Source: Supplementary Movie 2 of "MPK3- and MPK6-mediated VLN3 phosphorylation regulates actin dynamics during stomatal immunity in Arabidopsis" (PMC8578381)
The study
The authors ask what the actin-binding protein villin3 (VLN3) does in Arabidopsis guard cells during defence against bacteria, and whether phosphorylation by the kinases MPK3 and MPK6 changes how VLN3 acts on actin. They combine plant genetics, live imaging of guard cells and tests with purified proteins.

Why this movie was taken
It belongs to a set of purified-protein tests; there are no cells in it. Ready-made actin filaments labelled with Oregon green (shown in grey) are attached to the cover glass of a flow chamber and filmed by time-lapse TIRF microscopy, which lights only the layer next to the glass. Recombinant VLN3, not treated with kinases, is perfused in; the matching figure gives 1 nM VLN3 with 10 µM free calcium. VLN3 itself is not labelled. Other movies in the set show actin without VLN3, or with kinase-treated or mutant VLN3. Single panel; frames 1 s apart, printed clock 0 to 39 s; scale bar 2 µm. The paper does not say what the bright round spots are.

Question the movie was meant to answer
How do individual actin filaments behave over time in the presence of VLN3 that has not been phosphorylated?

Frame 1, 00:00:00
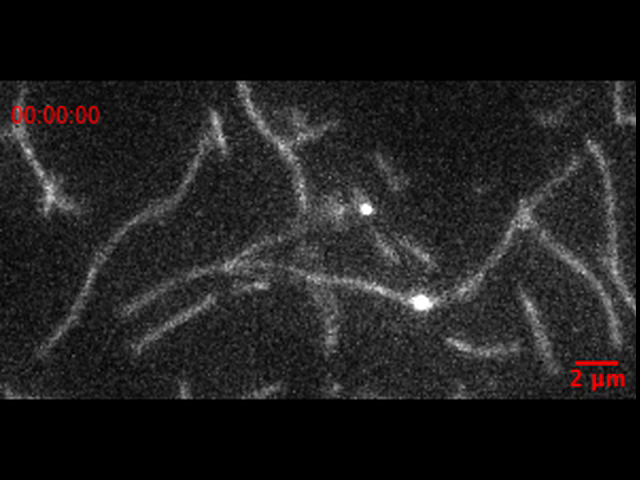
Each strand here is a single actin filament, or a few overlapping ones: a polar, two-stranded helix of subunits whose barbed and pointed ends differ in how fast they gain and lose actin. Oregon green on the subunits makes the filaments visible, while VLN3 is dark, so its action must be read from what the filaments do. In other work, plant villins, relatives of gelsolin, bind along filaments and can bundle them; VLN2 and VLN5 also sever them at micromolar free calcium (PMC4287052), and some villins cap barbed ends. At 10 µM free calcium, VLN3's severing activity, if it has one, should be favoured. Severing would open a gap within a continuous filament, bundling would draw neighbours together and brighten them, and depolymerization would shorten filaments only from their ends.

At clock zero the filaments are mostly long and continuous, one running roughly 14 µm in gentle curves, as expected of a semiflexible polymer held at scattered points. Some cross or touch, which is not evidence of bundling. Blurred stretches are probably loosely tethered segments fluctuating out of the illuminated layer. Short pieces already lie among them, two nearly in line across a gap; these could be earlier breaks or separate filaments, so only later frames can show severing.

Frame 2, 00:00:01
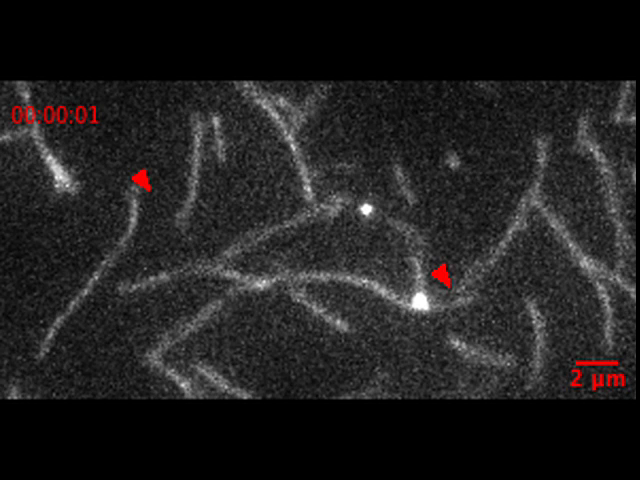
The long, roughly 14 µm filament has been severed within one second. It is now two pieces, about 9 and 5 µm, whose new ends have swung more than 2 µm apart. Together they match the parent's length, so the filament broke internally and little actin was lost; depolymerization would have shortened it from its ends. The recoil fits a bent, loosely tethered polymer relaxing once cut.

The second arrowhead, presumably also marking a break, lies just beyond the large bright spot. The filament there now seems to end as two faint, offset strands, but this is less certain because the region is dim.

Calcium-activated VLN3 is the likely cutter: in other work, gelsolin relatives bind the filament's side and disrupt contacts between subunits. Light damage or bending stress could also break labelled actin, so the VLN3-free movie is the needed control. The other filaments' shifts look like thermal bending, with no clear bundling.

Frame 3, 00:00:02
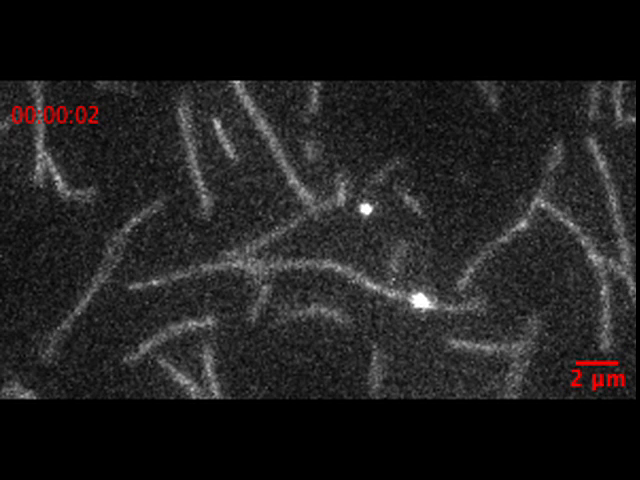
Both cut filaments stay cut, and their loose ends now move independently, as severed semiflexible polymers should. On the left, the facing ends swing sideways by more than a micrometre but remain about 2 µm apart, while the pieces keep their lengths of roughly 9 and 5 µm. Subunit loss from the new ends is therefore too small to see over this second. That fits internal cutting by VLN3 rather than depolymerization, although whether VLN3 caps the new barbed ends cannot be told.

The break beyond the large bright spot, uncertain before, is now convincing: the two strands end separately, offset by about 1 µm.

A sharply kinked filament at lower left may also have parted at its bend, where two separate ends now lie. Strained subunit contacts could make a bend easier to cut, but two overlapping filaments drifting apart would look the same. The strand rising from the bright spot has faded to patches, by breakage or by leaving the illuminated layer.

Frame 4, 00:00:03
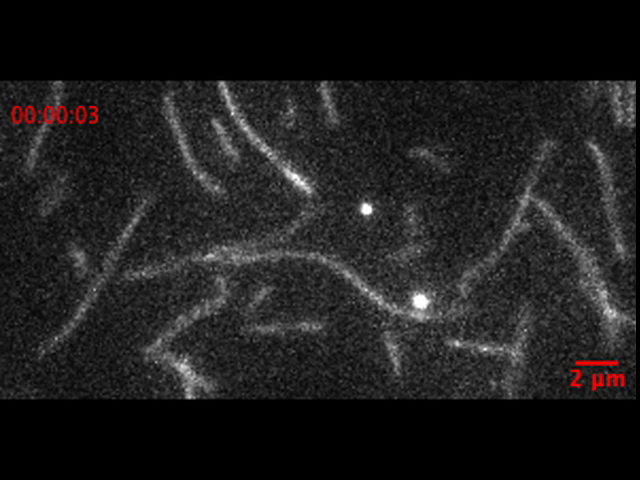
Touching actin filaments come apart near the centre, while the first cut pieces show no measurable end loss. The upper filament now ends freely about 1 µm from the faint oblique strand it met a second ago. At 1 and 2 s the oblique strand already ran on past that contact, so these were two filaments touching rather than one sharply bent filament, and no cut by VLN3 is needed to explain their parting. The upper filament's brighter tip could reflect overlap or closer contact with the glass, so it is weak evidence for bundling.

At upper left, a hooked filament has lost its bent end, leaving a straight strand and dim patches. Severing at the bend is plausible, though the end may have left the illuminated layer.

The first two fragments remain roughly 9 and 5 µm, and the longer one has straightened, as expected of a freed elastic polymer. At lower left, the ends I thought had parted meet again, so that suspected break is doubtful; overlapping filaments explain it better.

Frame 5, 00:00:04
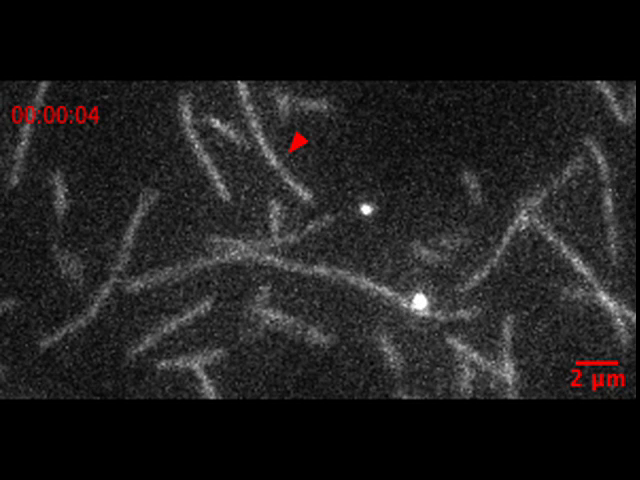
Calcium-activated VLN3 has not produced a clear new cut in this second. The upper filament the arrowhead marks still looks continuous and gently bent, with only a slight dimming near that point, so the authors may be flagging a break resolved in the next frame. Its bright tip has dimmed to the level of the rest, which argues against stable bundling there. A fragment of about 2 µm has appeared beside the oblique strand; it may have come off that tip, or simply have drifted into the illuminated layer.

The first cut pieces still measure about 9 and 5 µm, so actin loss from their ends remains below detection, and the longer one has bent again where it meets the central filament. That central filament remains whole. A second strand that overlapped it now shows a splayed free end, suggesting loose contact rather than tight crosslinking.

At lower left, the kinked ends have parted again, so these are two separate filaments by now, whether cut or merely overlapping before.

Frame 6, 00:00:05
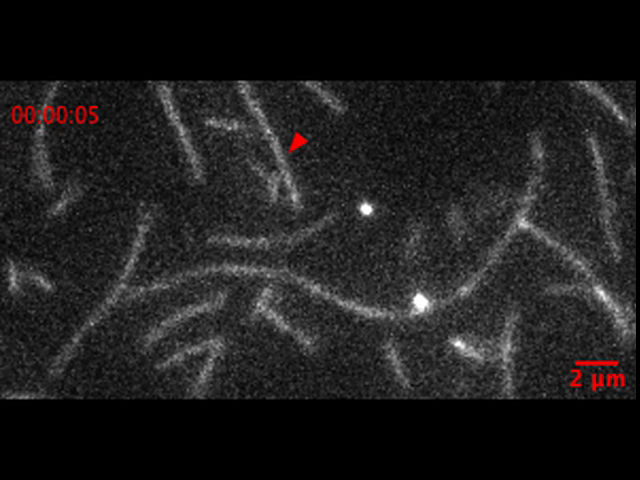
The dominant change this second is actin filaments separating from one another, with no clear new cut by VLN3. Near the centre, the overlapping strand has lifted about 1 µm off the long filament, which stays whole beneath it, so no stable villin crosslink held them. The 2 µm fragment has moved up beside the upper filament's tip, so it is mobile and only loosely tethered, though its origin remains unknown. The filament at the arrowhead has straightened without a gap, at roughly its earlier length.

At right, two strands that met at a sharp angle now end more than 2 µm apart. Their ends were already apart from 1 to 3 s and met only at 4 s, so these are two filaments touching and parting, not one filament cut at its bend.

Beyond the large bright spot, the offset strands now form one nearly continuous curve. Realigned or overlapping ends of the cut filament could explain this; end-to-end annealing cannot be shown. The earlier 9 µm fragment keeps its length.

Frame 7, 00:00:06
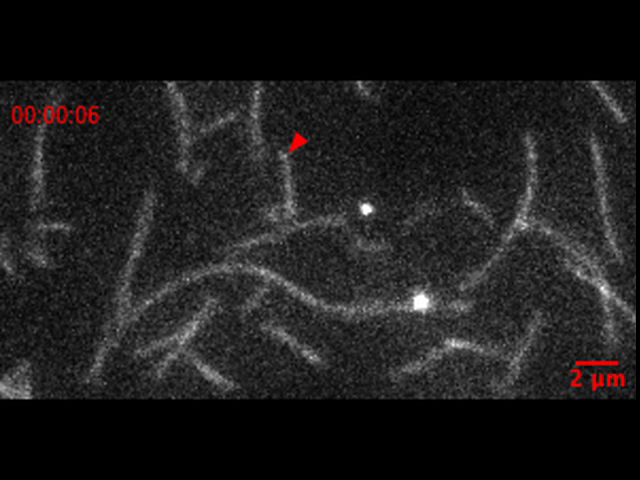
The filament at the arrowhead has now been severed, about two seconds after the mark appeared. At 5 s it ran unbroken for roughly 6.6 µm within view; now an upper piece of about 3.6 µm and a lower one of about 3.3 µm have facing ends more than 1 µm apart sideways. Their summed length matches the parent's, so the helix was cut internally with little actin lost. The filament was nearly straight just before, so a sharp bend was not needed, which fits VLN3 disrupting subunit contacts, though light damage remains possible.

Beyond the large bright spot, the two strands end separately again, nearly 1 µm apart, so at 5 s the cut ends had probably only realigned, not annealed.

Below the central filament, a kinked strand has become two pieces, either cut at the bend or touching filaments parting. At far right, overlapping strands splay apart, again arguing against stable bundling.

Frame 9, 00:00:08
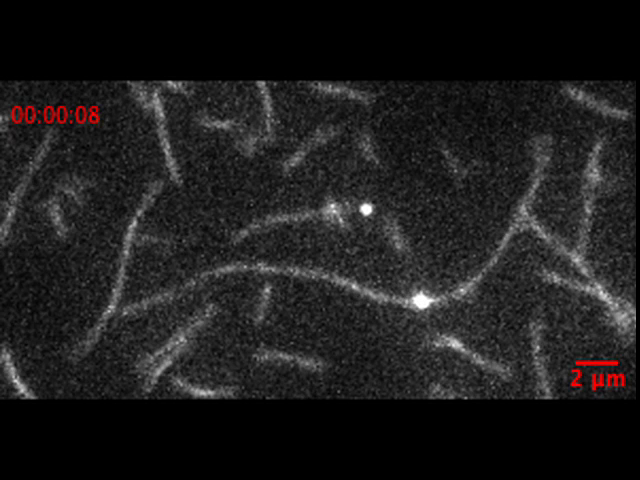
The severed arrowhead filament stays severed, as an internal cut by VLN3 predicts. Its lower piece has come off the oblique strand and swung toward horizontal; a strand of about 2.9 µm, close to its earlier length, is probably that piece, so end loss remains undetectable. The two pieces below the central filament also move independently, supporting their separation.

At lower right, a filament kinked over a bright point loses about 2 µm of one arm, leaving roughly 4 µm. That arm was absent at 5 s and appeared only at 6 s, so a passing fragment, or a stretch dipping into the illuminated layer, explains it better than severing. The bright point has kept its place on the glass from the start, so it is probably an anchor on which the filament pivots.

Beyond the large bright spot, the actin forms one smooth curve at both 7 and 8 s. Its length, about 10 µm, is slightly less than the stub and strand together, about 11 µm, which fits realigned or slightly overlapping cut ends, though annealing is not excluded. At lower left, two filaments lie parallel but resolvably apart, so tight bundling by VLN3 is still not shown.

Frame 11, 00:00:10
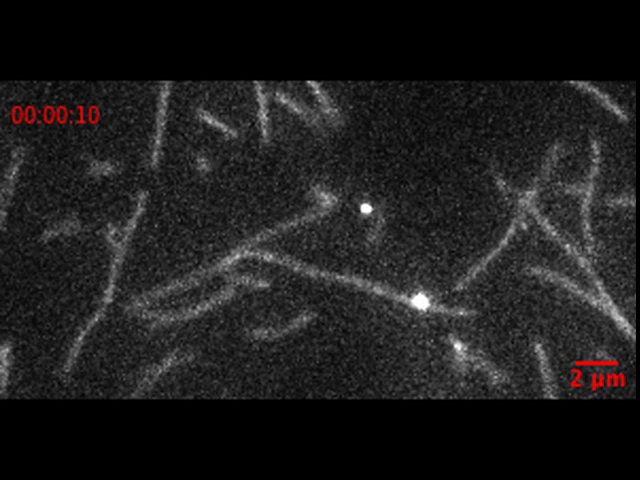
Severed filament ends now realign and part again, and no new cut by VLN3 is clear. Beyond the large bright spot, the smooth curve has separated into a stub of about 2.5 µm and a strand ending roughly 1.4 µm away. The two are apart at both 9 and 10 s, so the earlier continuity was probably overlapping or realigned ends, which makes annealing less likely.

The first cut filament shows the same thing: at 9 s its pieces lined up into an apparently whole strand, then reopened a gap of about 1.4 µm. Its lower piece is still about 9 µm, so end loss remains undetectable over nine seconds.

Near the centre, the oblique strand, now the upper filament there, has swung onto the long one, while two strands below now meet end to end. Their contacts look barely brighter than overlap would make them, so VLN3 crosslinking would need contacts that persist.

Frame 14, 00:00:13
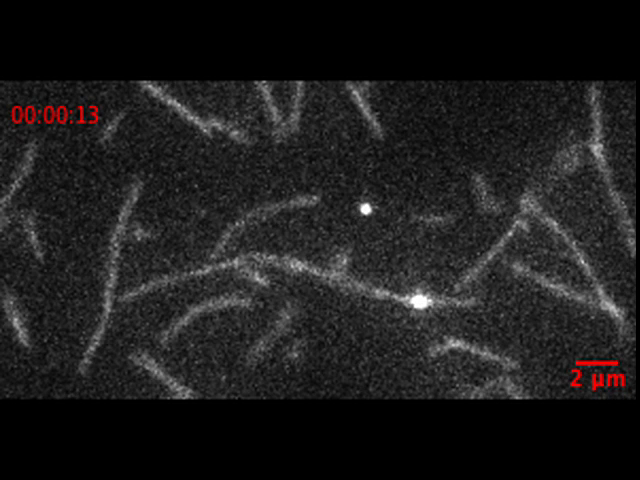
The actin network loosens over these three seconds, and VLN3 makes no clear new cut. The upper filament, which had swung onto the long central one, rides along it for two seconds and then comes off whole, at about 6 µm throughout, so their contact was transient rather than a stable crosslink. The two strands below have also parted. Only a stub of about 1.5 µm keeps touching the central filament for three seconds. Its other end stays at one spot on the glass, so a surface anchor probably holds it there and no VLN3 link is needed.

The earlier cuts persist. The first filament's lower piece is still about 9 µm, so loss from its ends stays undetectable, while its upper piece has left its old line; an oblique strand now at the top may be that piece pivoted. Beyond the large bright spot the cut ends stay apart in every frame, by about 1 to 1.5 µm, supporting a real break. Short fragments near the upper filament's tip change place every second, as freely diffusing pieces would. At far right two strands now meet end to end, which could be overlap rather than annealing.

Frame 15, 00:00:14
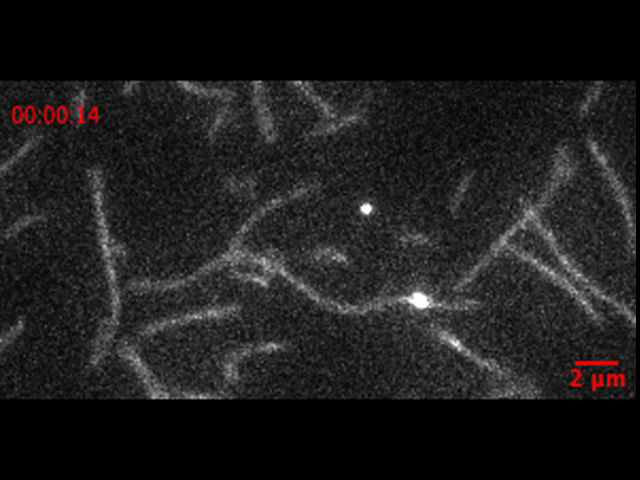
The actin filaments bend hard this second without a clear new cut by VLN3. The long central filament buckles into an S, its middle swinging about 1.3 µm toward the lower strands, yet it stays continuous at roughly 14 µm up to the large bright spot. Thermal bending this strong did not break it, so bending alone seems a weak explanation for the earlier breaks, though VLN3 might still favour strained sites.

The upper filament touches the central one again, now only by its lower end. Such repeated contact and release argues against a lasting crosslink. The stub below has turned to lie nearly alongside, with a gap along most of its length, which weakens but does not exclude a VLN3 link at its inner end.

At far right, the two strands that met end to end are over 1 µm apart again, favouring overlap or realignment over annealing, unless VLN3 cut there. The first cut filament's lower piece, though bent, still measures about 9 µm.

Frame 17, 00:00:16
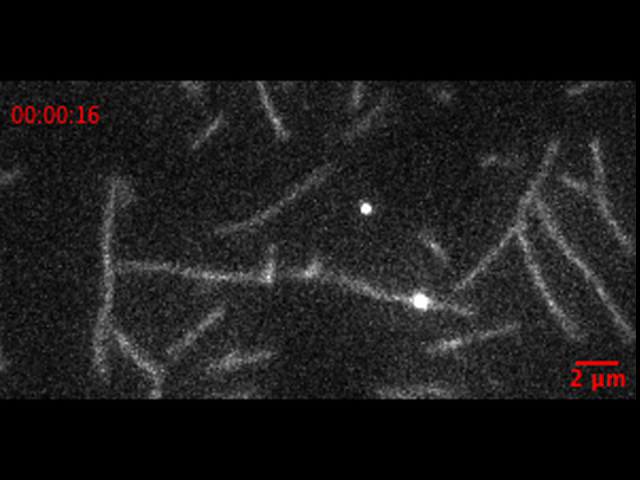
Thermal motion, rather than a clear new cut by VLN3, still explains most of what the actin does. The central filament relaxes from its S to nearly straight within two seconds, as an intact elastic polymer should. It remains about 14 µm long, although it dims slightly beside the short stub, where a cut is possible but unproven.

That stub, about 1.7 µm long, first merged with the central filament and now stands upright across it. Its lower end has kept the same place on the glass since about 10 s, so the stub pivots on a surface anchor while the central filament sweeps over it. Their contact therefore says little about a VLN3 link. A second short fragment now touches nearby. The upper filament, by contrast, has come off again at about 6 µm, unshortened.

Beyond the large bright spot, the two cut ends still lie more than 1 µm apart, as they have since 9 s, so that break now looks secure. A separate strand of about 6 µm, hanging from the junction farther right, swings steeper without shortening. The first cut filament's lower piece is still about 9 µm, showing no measurable end loss.

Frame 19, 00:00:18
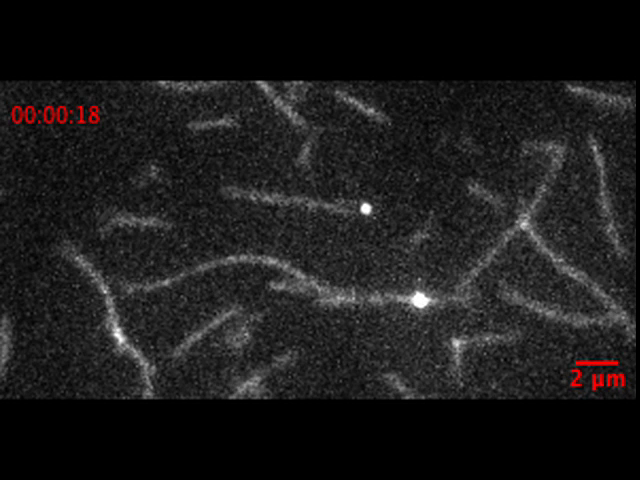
The first filament's long fragment, which had held at about 9 µm since its original cut, has now been severed again. Within one second it became an upper piece of about 3.3 µm and a lower one of about 5.6 µm, separated by roughly 1.5 µm. Their sum nearly equals the parent's length, so the helix broke internally. The upper piece probably then pivoted to horizontal, since a strand of about 3.2 µm lies there at 18 s. Repeated cutting of one filament fits VLN3 acting at many sites along its side, though light damage is not excluded. The bright stretch on the lower piece is best explained by overlap with its neighbour.

The central filament bows upward as one continuous strand at 17 s, so the dimming I noted was probably not a cut. The short stub beneath it swings round its fixed end, so their contact follows the anchor rather than a VLN3 link. At right, a strand of about 5.8 µm swings off the junction whole. Below it, a filament of about 4.5 µm folds at nearly a right angle on the bright point that has stayed fixed on the glass throughout. An intact helix would hardly bend that sharply, so two fragments sharing one anchor, or a break there, are more likely.

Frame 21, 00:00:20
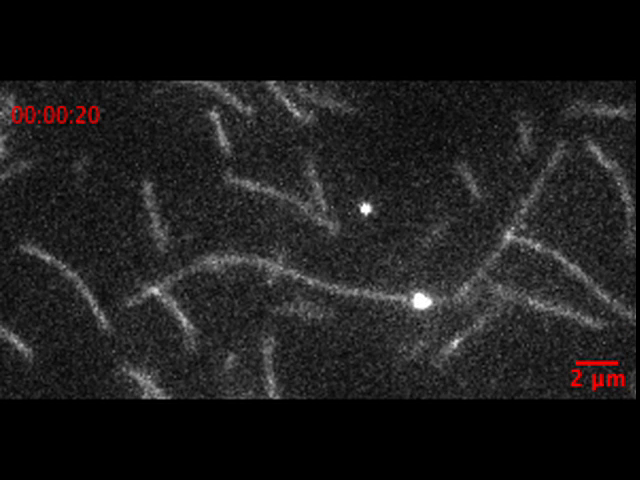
The actin fragments rotate and exchange contacts over these two seconds, with no convincing new cut by VLN3. At left, the strand that looked continuous at about 9 µm parts into a curved filament of about 6 µm and a separate piece below. The curved one is close to the 5.6 µm measured for the lower cut product, so an overlap probably came apart, though a cut is possible. The 3.2 µm upper product turns upright with little change in length.

A fragment of about 2.3 µm joins the upper filament's end, imitating a bent filament, then separates; the upper filament stays near 6 µm. Another, about 3.5 µm, swings up onto the intact central filament, where the brighter contact could be overlap or a VLN3 link. The anchored stub crosses the central filament again near its crest. At right, the T-shaped junction persists but jumps by about 1 µm, so the filaments slide or re-form their contact rather than staying locked at one point. The hinged filament below straightens, leaving only a faint patch beyond one end, so a break there remains uncertain.

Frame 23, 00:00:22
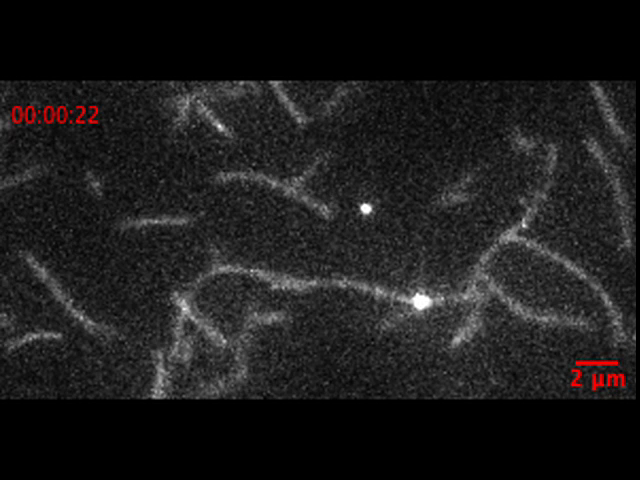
Contacts between actin filaments now outlast the movement around them, while VLN3 makes no clear new cut. The fragment of about 3.5 µm that swung onto the central filament's outer end stays with it for three seconds, even as that end bends sharply downward and the fragment pivots. The contact point shifts along the fragment, so sliding overlap competes with a VLN3 crosslink. At right, the T-shaped junction holds its place on the glass to within about 0.2 µm while its arms bow and straighten. A free VLN3 crosslink should move with the filaments, so a shared surface anchor is at least as good an explanation.

The anchored stub crosses the central filament and then lies alongside, thickening it locally; this is overlap around a fixed point rather than evidence of bundling.

At left, the 3.2 and 6 µm cut products turn or flex with little length change, so end loss stays undetectable. The hinged filament at right folds sharply, then shows only about 2.5 µm plus a faint patch: possibly a break, but part may have left the illuminated layer.

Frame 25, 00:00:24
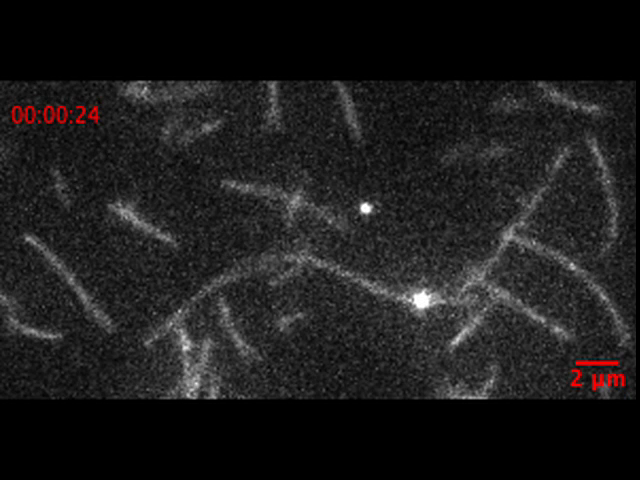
VLN3 makes no clear new cut over these two seconds; the contacts I took as possible links mostly loosen. The central filament's bent outer end swings out into a smooth arc, still continuous at about 14 µm, so that bend did not break. The 3.5 µm fragment is probably the strand now lying clear of it, which favours sliding overlap over a VLN3 crosslink. The fragment that thickened the central filament has splayed away, touching it by only one end: chance overlap, not early bundling, though that end could still be linked.

At right, the T-shaped junction persists while its arms bend, still compatible with a crosslink or a shared anchor. The hinged filament below it reappears briefly, then shows a straight arm of about 2.6 µm and a separate curved piece roughly 2 µm away. That supports a break, or two fragments that had been touching.

The upper filament dims beyond a crossing fragment without a clear gap, probably because it lifted from the glass.

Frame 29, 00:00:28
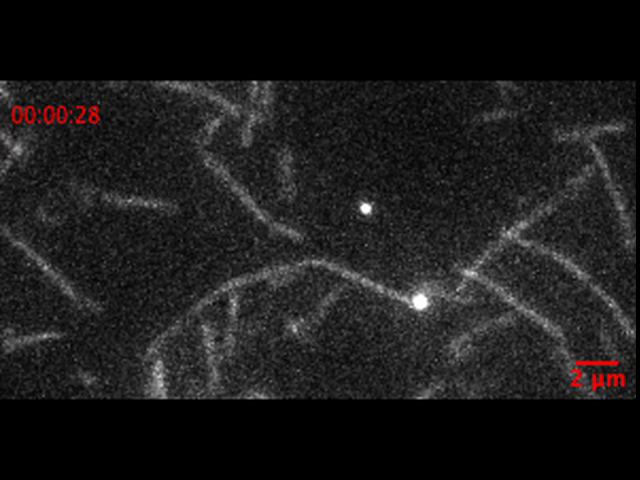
Thermal motion keeps rearranging already-cut actin over these four seconds, with no clear new break by VLN3. The upper filament, dim beyond its crossing fragment at 24 s, brightens along its whole length within a second. It stays near 6 µm, so that dimming was lifting rather than a cut, and the crossing fragment, about 2 µm long, drifts off separately. The central filament blurs and splays near its outer end, then relaxes into one arc of about 14 µm. The doubling was a second strand lying alongside; it now hangs below, still touching by its upper end. Zippering then splaying argues against stable bundling, though VLN3 could link that one point.

At right, the T-shaped junction stays fixed on the glass to within about 0.1 to 0.2 µm while its arms bow, so a surface anchor remains at least as likely as a crosslink. The short strand beneath has come away whole. At left, the cut products remain about 3.5 and 6 µm, with no measurable end loss.

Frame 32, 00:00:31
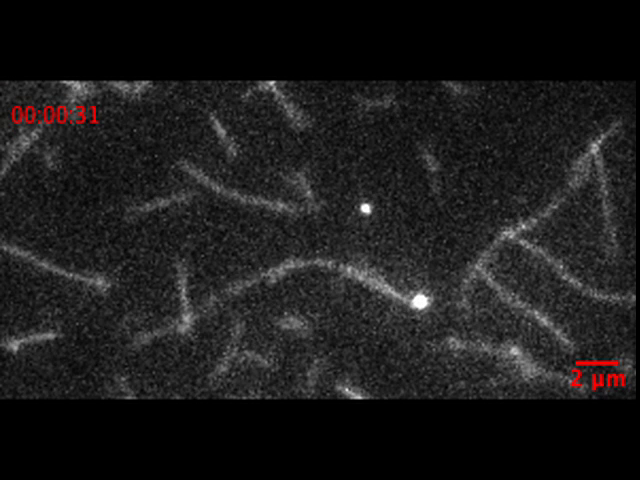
VLN3 makes no secure cut over these three seconds. Near the central filament's outer end, an upright fragment of about 3 µm crosses it at 29 s. At 30 s the filament still runs through this region; at 31 s a stretch of about 1.6 µm, just inward of the contact, dims to roughly half its neighbours' signal. Weak signal still runs through most of it and the two sides stay in line, so lifting from the glass explains this better than severing. The upright fragment pivots while touching the outer part, so a point link or chance overlap is possible. The hanging strand has come away, weakening its proposed VLN3 link.

At far right, the topmost strand rotates from crosswise to lie along the oblique filament, thickening it. This is a new bundling candidate, but two seconds is too brief to exclude overlap. The T-junction below still holds. The upper filament stays near 6 µm, showing no clear end loss.

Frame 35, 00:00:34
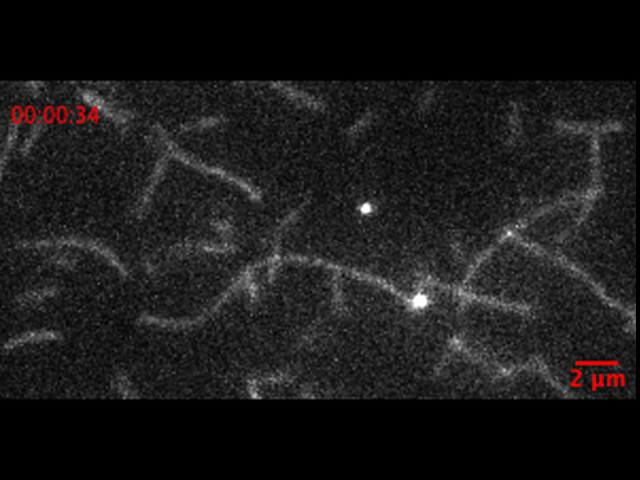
VLN3 makes no clear new cut over these three seconds. The central filament's outer end is fully lit again from 32 s, and at 34 s it bends smoothly, at a whole length of about 14 µm, through the stretch that had dimmed; that stretch had lifted from the glass and was not cut. The upright fragment comes off by 33 s, favouring chance contact over a VLN3 link, and another fragment crosses nearer the crest.

The bundling candidate at far right also fails: the topmost strand lies crosswise again at 32 s. The oblique filament now meets the hanging strand about 3 µm below its top, where they seemed to meet before, so that contact probably slid or re-formed. The T-junction alone stays put, as a crosslink or a surface anchor would.

The left-hand strand, now wholly in view at nearly 6 µm, matches the earlier cut product and shows no measurable end loss.

